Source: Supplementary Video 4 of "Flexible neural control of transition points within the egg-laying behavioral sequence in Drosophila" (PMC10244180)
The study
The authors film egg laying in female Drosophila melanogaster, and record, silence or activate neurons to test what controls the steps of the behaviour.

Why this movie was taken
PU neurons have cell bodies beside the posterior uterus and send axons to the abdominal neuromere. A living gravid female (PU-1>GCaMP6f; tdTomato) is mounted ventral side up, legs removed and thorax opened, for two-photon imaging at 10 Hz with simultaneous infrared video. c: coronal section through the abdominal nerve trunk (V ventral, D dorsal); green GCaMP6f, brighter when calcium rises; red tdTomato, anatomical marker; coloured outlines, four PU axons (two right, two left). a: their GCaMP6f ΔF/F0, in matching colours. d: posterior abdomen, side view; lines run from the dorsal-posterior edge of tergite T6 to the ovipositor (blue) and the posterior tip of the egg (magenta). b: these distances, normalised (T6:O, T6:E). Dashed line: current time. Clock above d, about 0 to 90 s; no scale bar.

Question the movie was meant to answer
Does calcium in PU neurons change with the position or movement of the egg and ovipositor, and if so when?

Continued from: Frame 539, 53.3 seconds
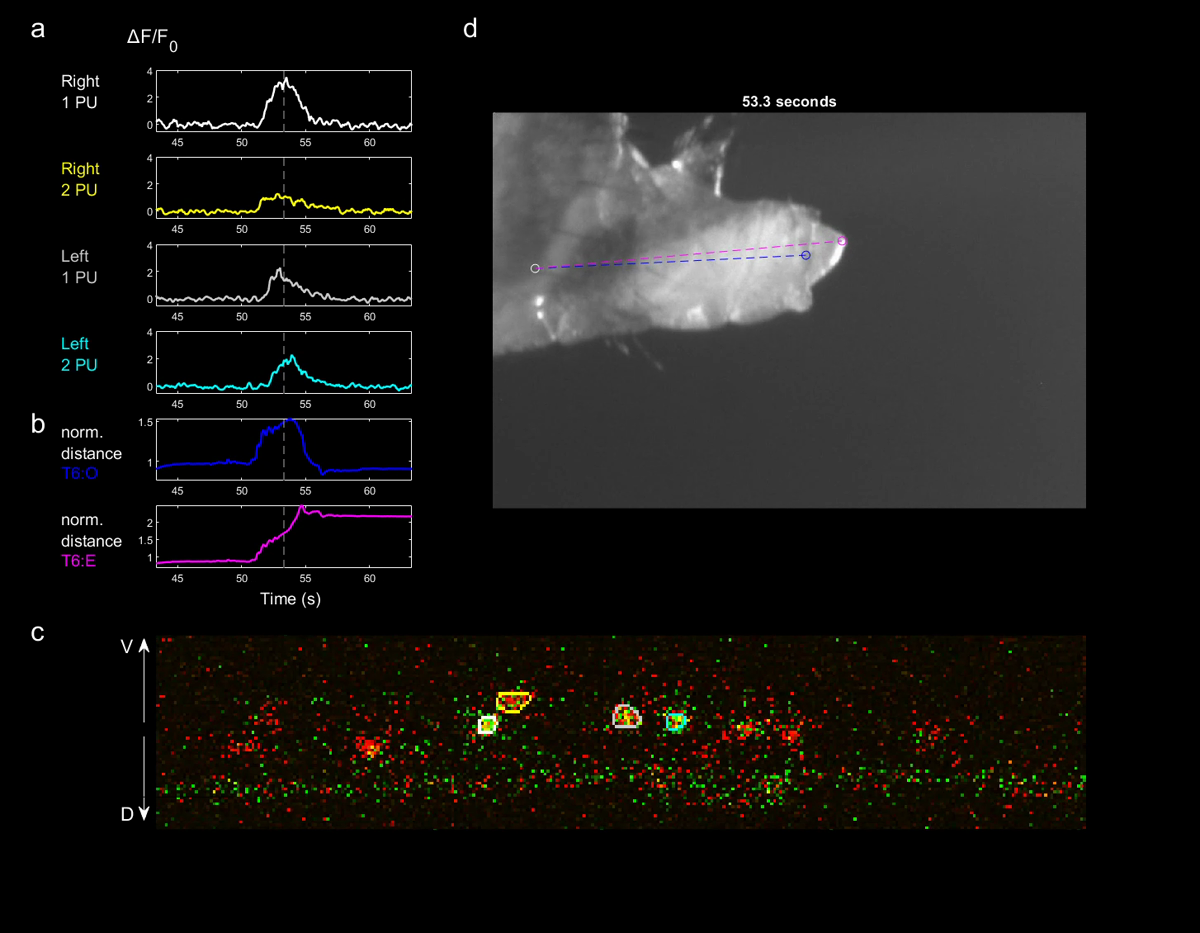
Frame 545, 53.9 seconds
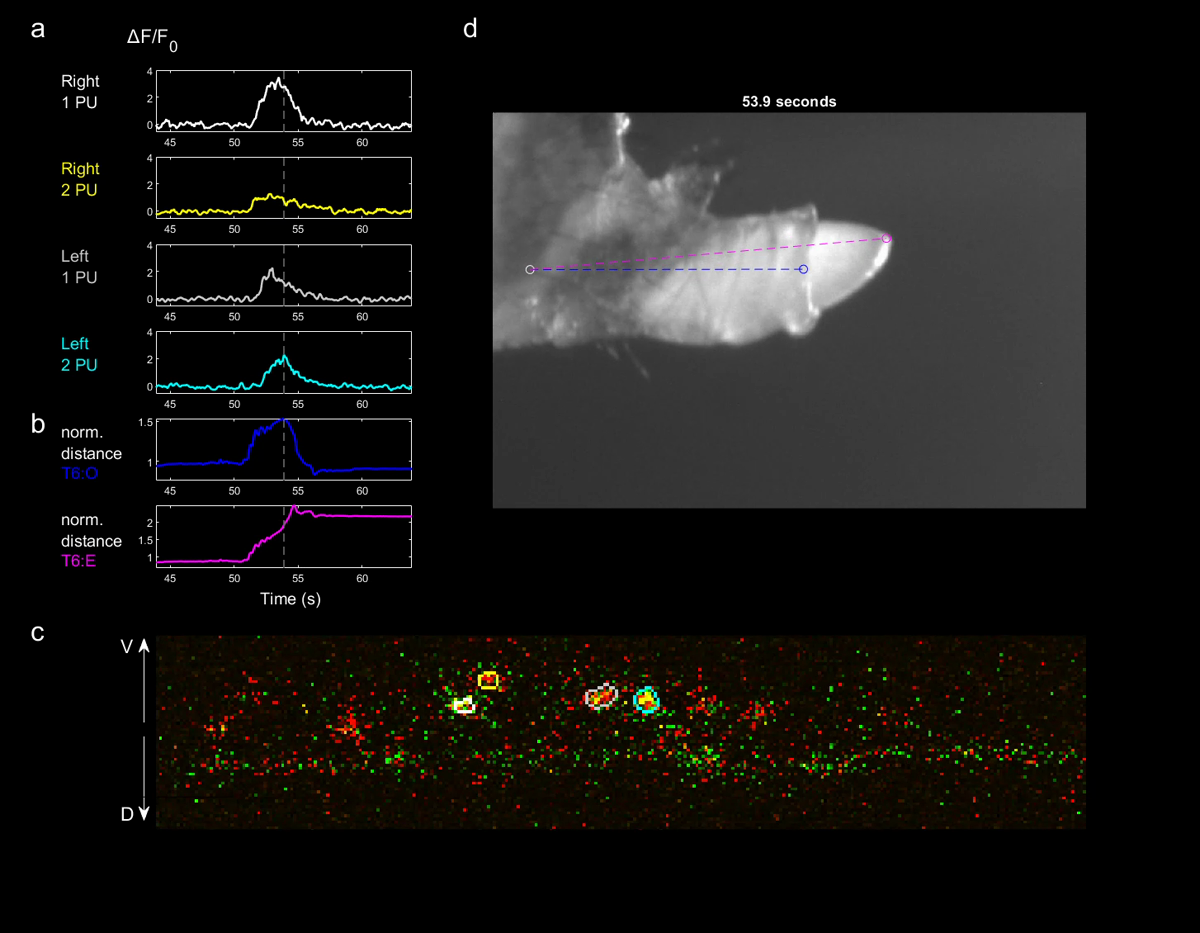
The female is driving the egg out faster through an outlet that no longer advances: T6:O stays near its 1.5 peak while T6:E climbs from about 1.7 to nearly 2. The ovipositor rim now fits as a taut collar around a broader part of the egg, so the outlet is probably stretched more than before. Continued uterine squeezing is the likely drive, although the muscle itself is not visible.

The PU axons now diverge. Left 1 has fallen from its peak near 2 to about 1, Right 2 slips below 1, and Left 2 is still rising, to about 2. Right 1 eases from just above 3 ΔF/F0 at 53.4 s to about 2.7, a dip no larger than those within its plateau in the failed push, so it is not yet certain that it has turned down. Since the axons disagree while the egg speeds up and the outlet is stretched most, neither egg speed nor outlet stretch can drive all four in the same way. Left 1's early fall could mean that its part of the uterine wall is unloading as the egg leaves. Adaptation is equally possible, because Left 1 also declined early in the failed push.

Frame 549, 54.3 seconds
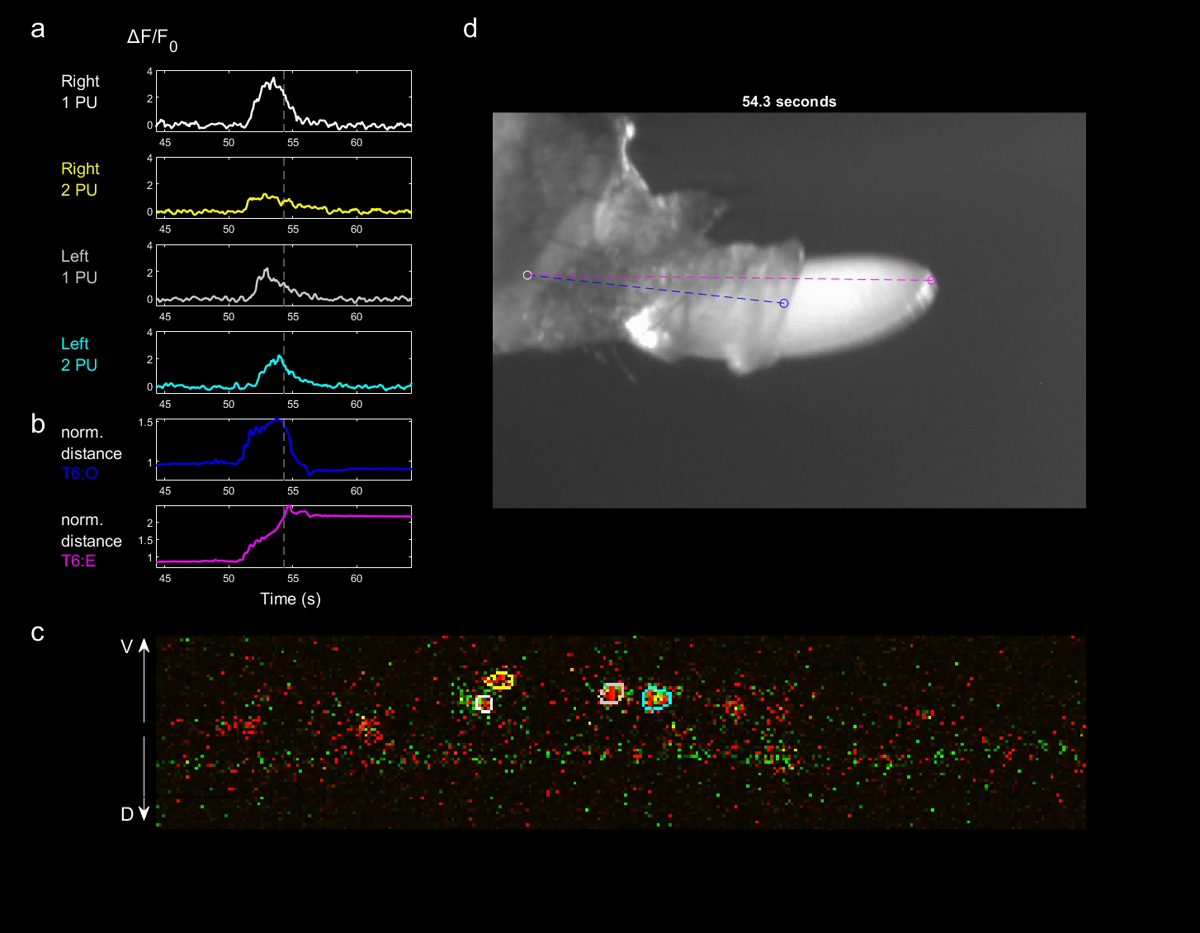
The female is now delivering the egg while her ovipositor draws back, so for the first time the two move in opposite directions. Over 0.4 s T6:O falls from about 1.5 to 1.4 as T6:E climbs to about 2.2, leaving roughly half the egg exposed. The rim is sliding back over the egg's broad middle. Past this point, elastic recoil of the stretched outlet on the tapering end could help squeeze the egg free, alongside continued uterine contraction.

All four PU axons are now below their peaks. Left 2 peaked near 2 at about 53.9 s and has turned down, Left 1 is near 1 and Right 2 around 0.6-0.7. Right 1 is plotted a little above 2, but its bright patch lies partly outside its outline here, so the size of its fall is uncertain. The left pair's calcium thus falls during the egg's fastest advance so far, with the outlet still widely stretched. This argues against egg movement as the main drive and favours unloading of the posterior uterus as it empties. Left 2 turns down about when the ovipositor starts to draw back, so outlet relaxation is another possible cause for that axon. GCaMP6f decay means firing probably dropped even earlier.

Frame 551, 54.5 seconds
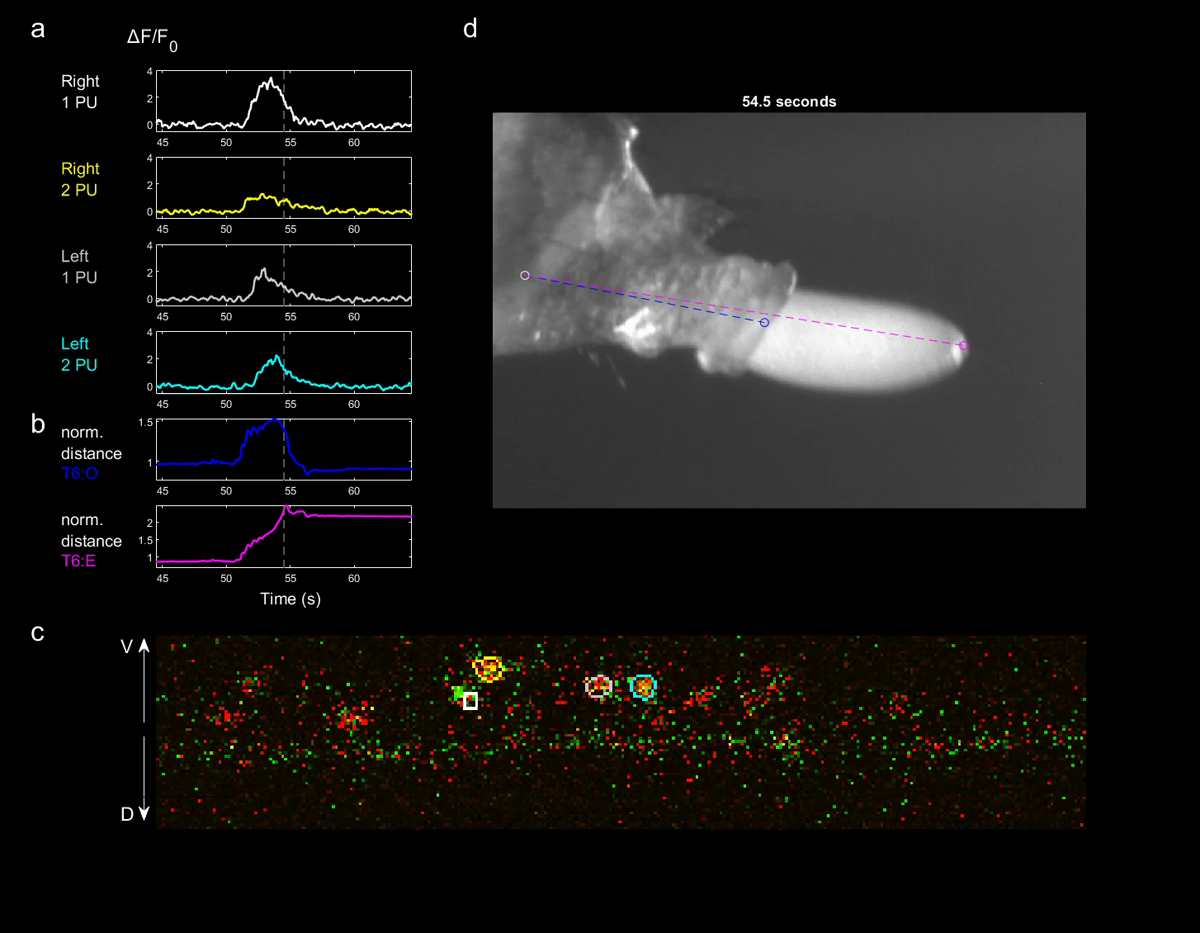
The female has driven the egg's widest part past the ovipositor rim, and the outlet is now slipping back over the tapering end still inside. In 0.2 s T6:E jumps from about 2.2 to 2.4 while T6:O falls by roughly 5%, so the egg is leaving faster than before. The rim, earlier a taut collar, now looks slacker and folded. This fits the suggestion that elastic recoil of the outlet helps expel the egg once it narrows, though uterine squeezing may continue. Egg and ovipositor also pivot together, probably through uneven muscle pull or recoil.

The left pair keeps declining through this fastest advance, while Right 2 holds near 0.8 ΔF/F0. Right 1 is plotted at 1.5-2, but its bright patch still lies partly outside its outline and the patch itself remains bright, so much of the plotted fall so far may not be real. Left 1's fall began more than a second before this slackening, so outlet relaxation cannot have started it; for Left 2 the two are too close in time to tell. Unloading of the emptying uterus remains a good explanation for the left pair.

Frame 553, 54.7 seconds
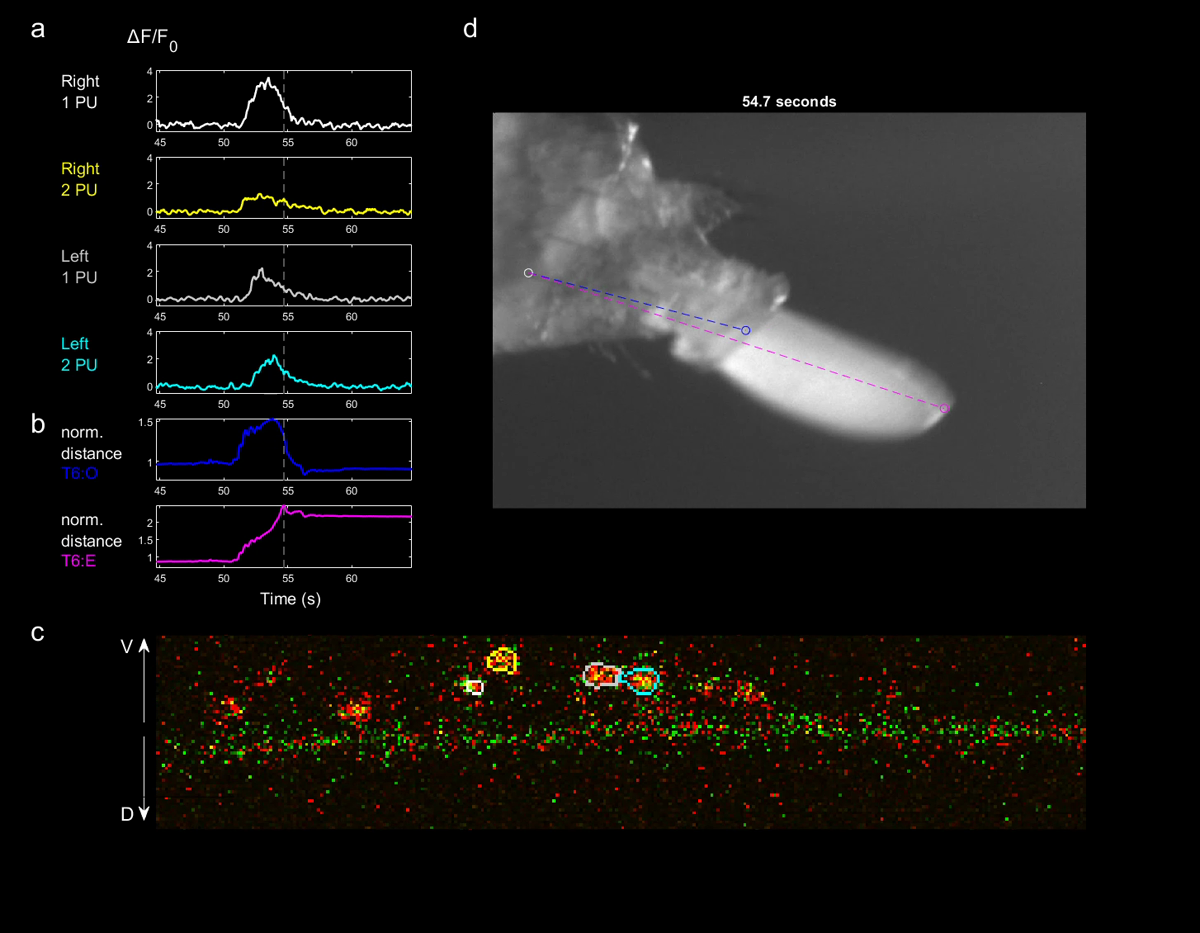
The female's egg has stopped gaining distance from the body, and delivery now continues by her ovipositor drawing back off it. T6:E levels off near 2.4, while T6:O falls by about another 8%, so slightly more shell is exposed with the front part of the egg still held inside. Here recoil mainly pulls the outlet off the egg rather than driving the egg outward, although the bend in the terminalia shortens the straight-line distance and could hide a small advance. Ovipositor and egg swing together, the egg more steeply, probably because body-wall muscles relax or pull unevenly while the rim still grips it.

Right 1 is down to roughly 1.5 ΔF/F0, and its patch is dimmer and back inside its outline, so its decline is now secure, though it may have begun only about now. The left pair keeps falling and Right 2 has not yet dropped clearly below 0.8. The rapid swing and retraction evoke no clear new transient, again suggesting that movement itself is not the stimulus. Some of the remaining signal is probably slow GCaMP6f decay.

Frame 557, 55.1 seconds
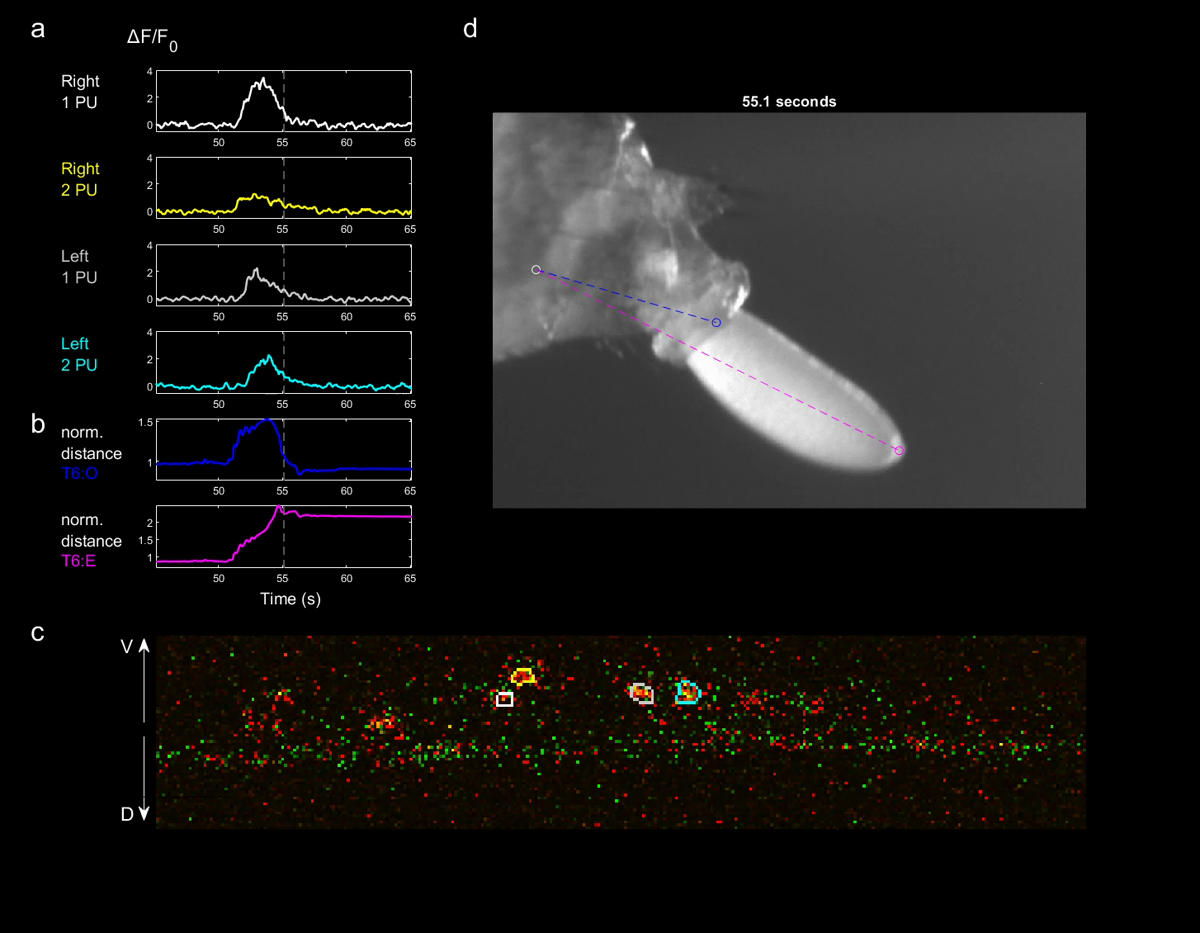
The female now retracts her ovipositor with the egg still gripped at its front end, so the two come back mostly as a unit. In about 0.4 s T6:O falls by roughly 15%, to near its resting value. T6:E falls by only about 7%, to near 2.25, as the rim slips slightly farther off the shell. The egg also swings more steeply, which shortens T6:E. Body-wall muscle relaxing while the bunched rim keeps its hold would probably produce both the recoil and the swing.

PU activity is fading out: Right 1 has dropped below 1 ΔF/F0 with little GCaMP6f left in its axon, and the other three carry only small, declining signals. An egg held in the outlet therefore does not sustain PU calcium. Uterine emptying fits, but the right axons also quieted with the egg still inside during the failed push, so loss of active uterine tension may be the cause common to both.

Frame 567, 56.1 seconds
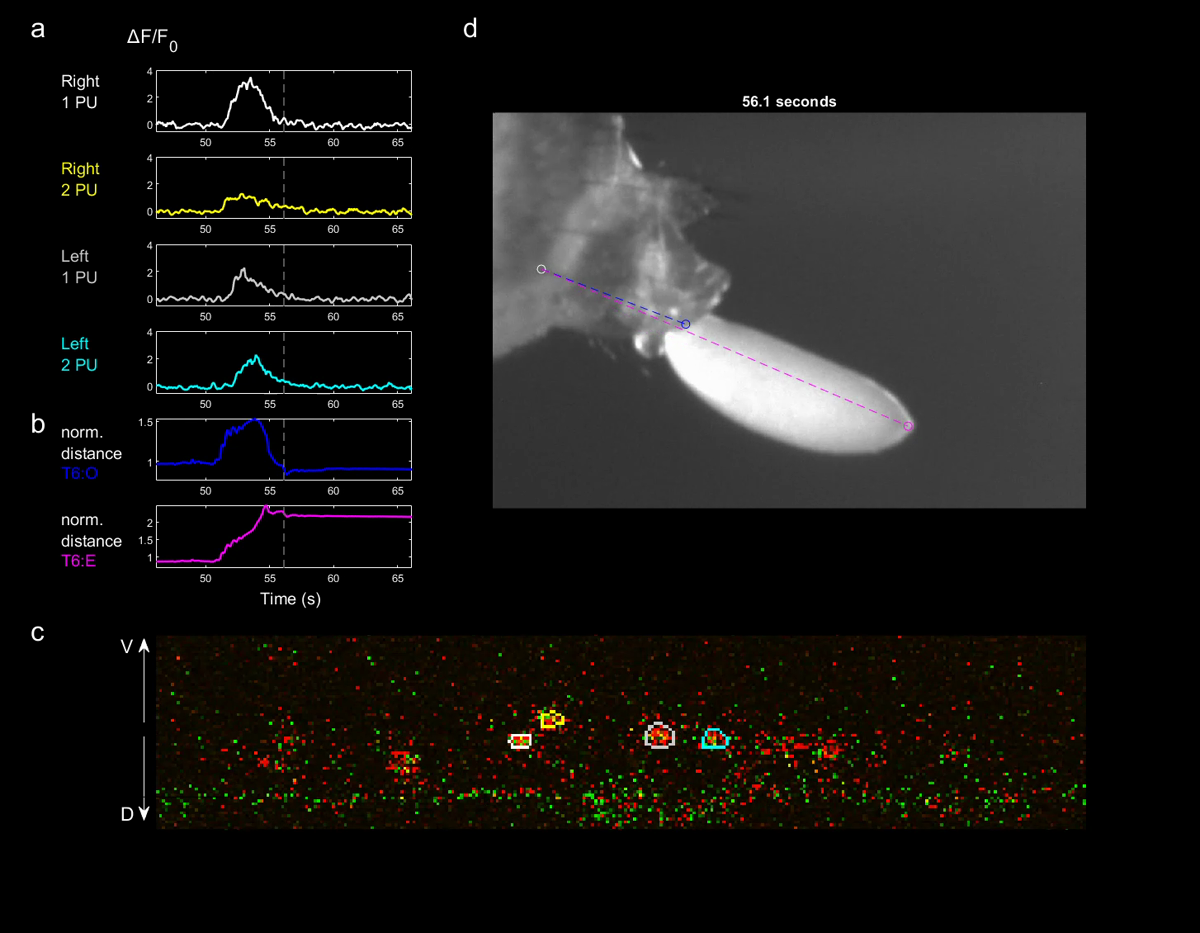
The female is peeling her ovipositor back off an almost fully delivered egg, whose front end still sits at the outlet. T6:O drops by nearly a fifth, to below its resting value, while T6:E changes little, staying near 2.2-2.3. Clearly more shell is exposed, so the rim is slipping off the egg instead of carrying it back as it did a moment ago. The egg also swings back toward the body's long axis, perhaps as the outlet's grip shifts. The ovipositor over-retracted after the failed push too, so muscle relaxation and elastic recoil probably drive this step whether or not an egg is delivered.

All four PU axons approach baseline, with small residual signals of similar size, about 0.3-0.4 ΔF/F0, which may be slow GCaMP6f decay. The retraction, swing and slipping rim evoke no new transient. This further supports outward-push tension in the uterus, rather than movement or contact at the outlet, as the stimulus.

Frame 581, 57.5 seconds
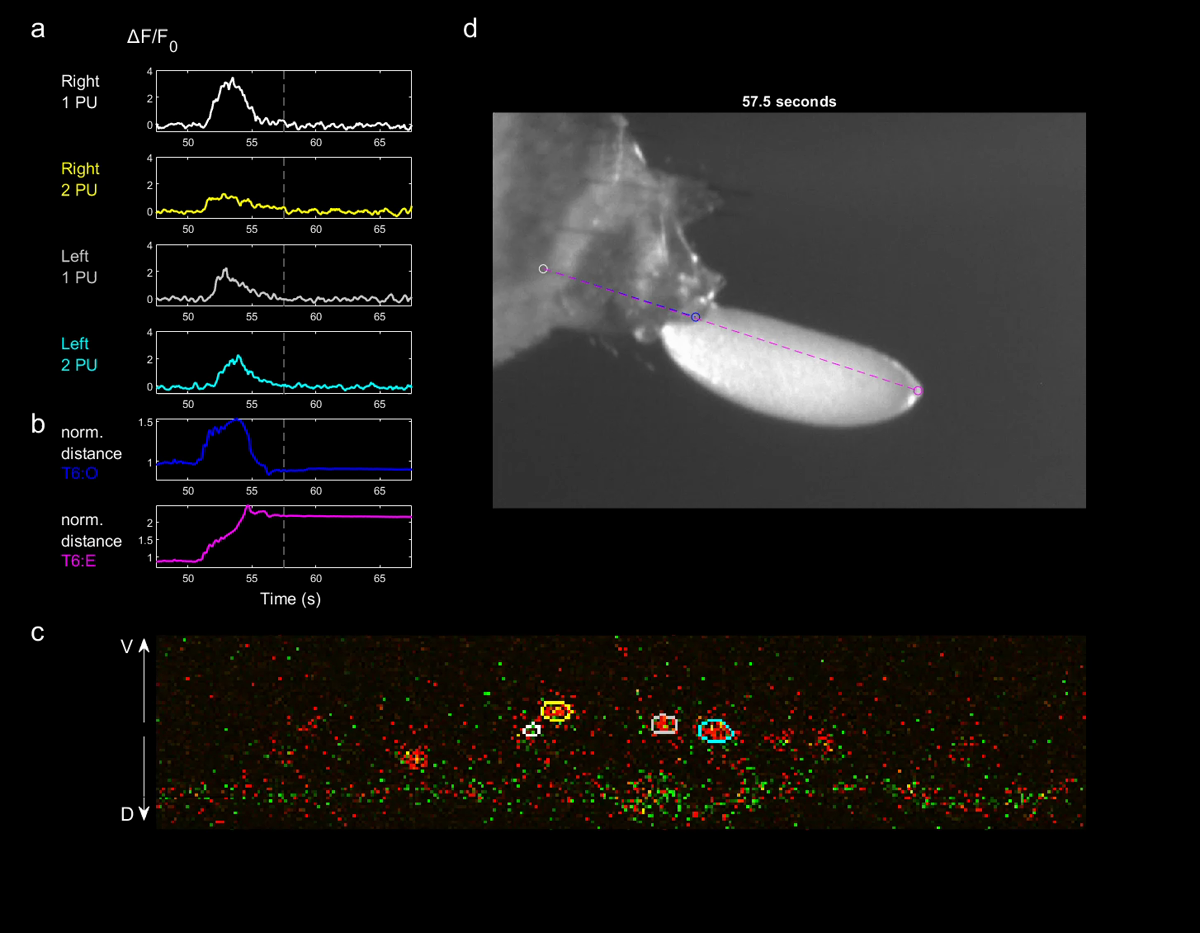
The female ends her over-retraction and settles with the egg almost fully out but still attached at the outlet by its front end. T6:O bottoms out near 0.85 at about 56.3 s and recovers only slightly, to around 0.9, while T6:E holds near 2.2, so delivery has stalled. The ovipositor folds narrower and the egg pivots further toward the body's long axis, probably as the outlet's plates close and their grip shifts. In *Drosophila* the front end carries the dorsal appendages, which may be what still holds it; shell adhesion is another possibility.

All four PU axons are now at or very near baseline, with tdTomato still marking them, so they are quiet rather than out of view. The residual signals faded smoothly, as expected for slow calcium and GCaMP6f decay. Ovipositor folding and the egg's swing evoke no new transient, so contact with an egg at the outlet does not sustain PU activity. A relaxed, emptied uterus would explain this silence.

